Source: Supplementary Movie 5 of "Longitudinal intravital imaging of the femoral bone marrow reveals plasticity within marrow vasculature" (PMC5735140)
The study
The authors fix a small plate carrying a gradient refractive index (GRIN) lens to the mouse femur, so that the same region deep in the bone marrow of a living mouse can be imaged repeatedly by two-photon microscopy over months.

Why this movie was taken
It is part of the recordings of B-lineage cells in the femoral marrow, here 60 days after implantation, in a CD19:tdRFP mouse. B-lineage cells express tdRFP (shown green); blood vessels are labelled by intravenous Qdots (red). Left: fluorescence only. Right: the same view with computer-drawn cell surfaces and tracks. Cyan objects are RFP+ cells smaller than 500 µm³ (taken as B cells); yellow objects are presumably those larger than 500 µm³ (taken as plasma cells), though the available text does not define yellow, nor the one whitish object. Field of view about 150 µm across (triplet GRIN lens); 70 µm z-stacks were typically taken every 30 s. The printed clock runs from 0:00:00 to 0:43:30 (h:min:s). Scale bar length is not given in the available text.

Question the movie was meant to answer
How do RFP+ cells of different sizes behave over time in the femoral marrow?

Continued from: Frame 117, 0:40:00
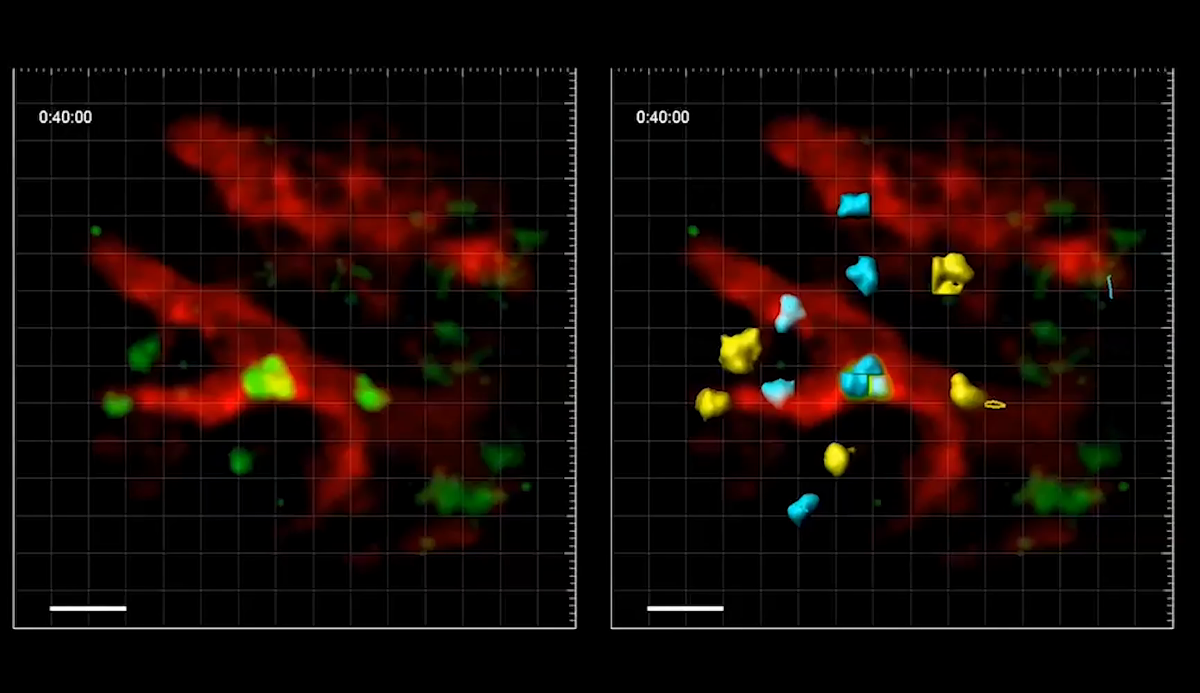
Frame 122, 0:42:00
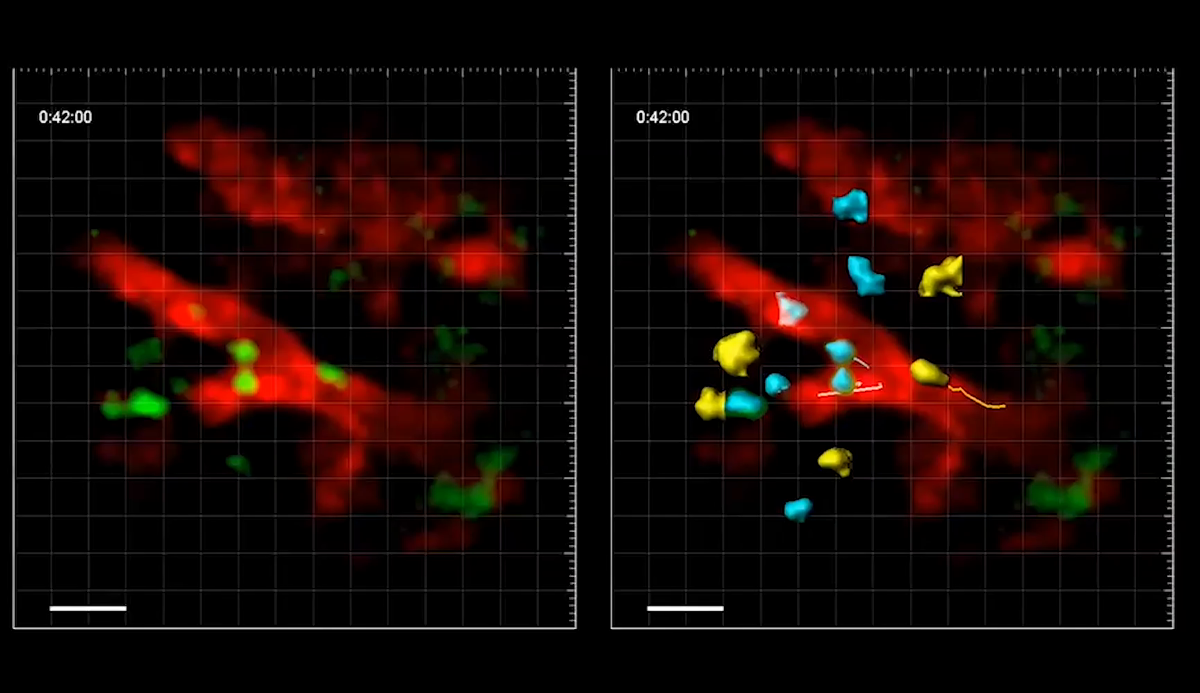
The small-class cluster at the vessel branch breaks up, so its hold there was temporary. One RFP+ cell pulls out along the left arm by 40:30 and stands apart by 41:00, while the other two line up across the fork between the left arm and the oblique vessel, shifting only about 5 µm, then hold. Three separate tdRFP bodies support a genuine third cell at 40:00. At 41:00 each overlies a cell-sized gap in the Qdots, and the detached cell's gap is ringed by filled lumen, so these cells are probably inside the vessel.

By 41:00 another small RFP+ cell appears near the arm's far end. At 41:30 the detached cell's tdRFP is gone, and the far-end signal, lying against the resident large cell, has become elongated, then brightens by 42:00. The detached cell may have slipped or sprinted about 15 µm to join it, but its track does not make that link.

As these cells gather there, the far 15 µm or so of the left arm loses its Qdots between 40:30 and 42:00, leaving a blunt stump that fills more brightly. tdRFP in cells beside it persists, so a depth change is unlikely. Cells blocking or filling the lumen, or local collapse, fit better; which came first is uncertain.

The large-class cell returns about 11 µm toward the branch at roughly 5 µm/min, confirming its reversal.

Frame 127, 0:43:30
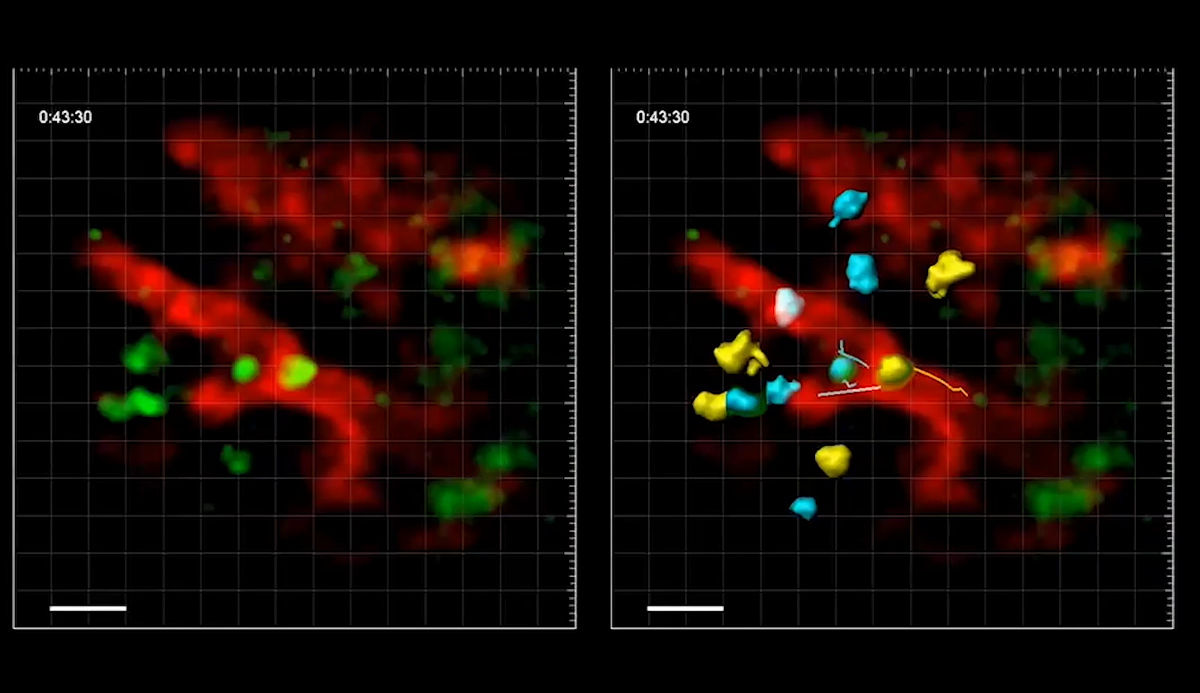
The large-class RFP+ cell reaches the branch point again, completing its retreat from the right-hand arm. It advances about 9 µm in 90 s but slows with each step, and its stretched tdRFP becomes bright and round, as expected when a crawling cell withdraws its front and pauses.

The small-class pair at the fork of the left arm separates. The upper RFP+ cell edges about 2–3 µm away by 42:30, then is gone at 43:00, while its partner stays bright within about 3 µm of its place, over a round gap in the Qdots. Selective loss fits a weakly held cell released into flow, but no departing cell is seen, so a depth change remains possible.

The far end of the left arm stays without Qdots to the end, with the two-lobed tdRFP signal sitting at its old position and a filled stump behind it. A block or collapse lasting at least 90 s fits this better than a passing gap in the plasma. The other tracked cells stay local.

Over the recording, both drawn classes contain retained and mobile cells. The clearest travel follows the vessel: one large-class cell repeatedly crawled and reversed, while small cells alternated brief holds with sudden moves. Most large-class cells stayed put, and the mobile one had an outline near the small range, so its motility is weak evidence about plasma cells.

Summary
The femoral marrow holds most tracked B-lineage cells locally while a few travel, chiefly along its vessels. From other work, stromal CXCL12 and adhesion molecules support such retention; neither is visualised here. Both signals faded gradually to 11:30 without the vessels moving, then recovered together at 12:00 with most cells in place, so light or focus was probably lost and restored. One large-class RFP+ cell crawled to the right-hand vessel arm at 14:00–16:00, reached the branch point by 19:30 and followed the oblique vessel until 23:00. It reversed from 24:30, retraced its route onto the right-hand arm by 33:30, then reversed again, returning to the branch by 43:30. Small-class cells appeared at the branch at 27:00 and 30:30, alternating holds with sudden moves. A pair formed by 34:30, a third cell joined by 40:00, and the cluster broke up from 40:30. As RFP+ cells gathered at the left arm's far end, that segment lost its Qdots by 42:00 and stayed empty. Another small cell crawled about 30 µm through tissue between 22:00 and 37:30.

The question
The movie answers this partly. Both drawn classes contain cells that stay local and cells that travel, but only one large-class cell clearly migrated; the others stayed. It crawled with pauses and reversals, as at 14:00–23:00, 24:30–33:30 and 38:30–43:30. Small cells at the vessel branch moved in bursts between holds, at 27:00–35:00 and 40:30–43:30, and one moved slowly through tissue. Other small cells were as stationary as the large ones. The size comparison hangs on that single migrant, whose outline during travel was often 7–8 µm across, near the small range, so it may not be a plasma cell. In CD19:tdRFP mice carrying a Blimp1 reporter, 96% of RFP+ cells above 500 µm³ were Blimp1+, and tibial plasma cells included a more mobile subset although B cells moved more on average (PMC11466647). Volume is thus a useful proxy for populations, but few travellers, unstable drawn volumes, detection gaps and uncertain track links prevent a firm comparison here.

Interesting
First, the large-class migrant travelled both ways along one vessel, and Qdot signal often dipped beneath it. This could be patrolling inside the lumen; I am confident of the reversals and moderately so of the luminal position, since masking or denting of the vessel is possible. Endothelial labelling with three-dimensional tracking, then integrin or CXCR4 blockade, would test this.

Second, small-class cells repeatedly appeared at the branch point and held there, and several later coincided with cell-sized gaps in the Qdots. It may be a favoured arrest site inside the vessel, with moderate to low confidence because arrival from another depth is possible. Transferred labelled B cells, faster volumetric imaging, flow measurement and VCAM-1 blockade could test it.

Third, the left arm's far end lost its Qdots at 40:30–42:00, just as RFP+ cells gathered there, while neighbouring cells stayed bright. Cells plugging the lumen, or a local collapse that trapped them, could explain this. I am fairly sure of the local loss, but not of cause or order. Labelling red cells, endothelium and all leukocytes while measuring flow would test it.

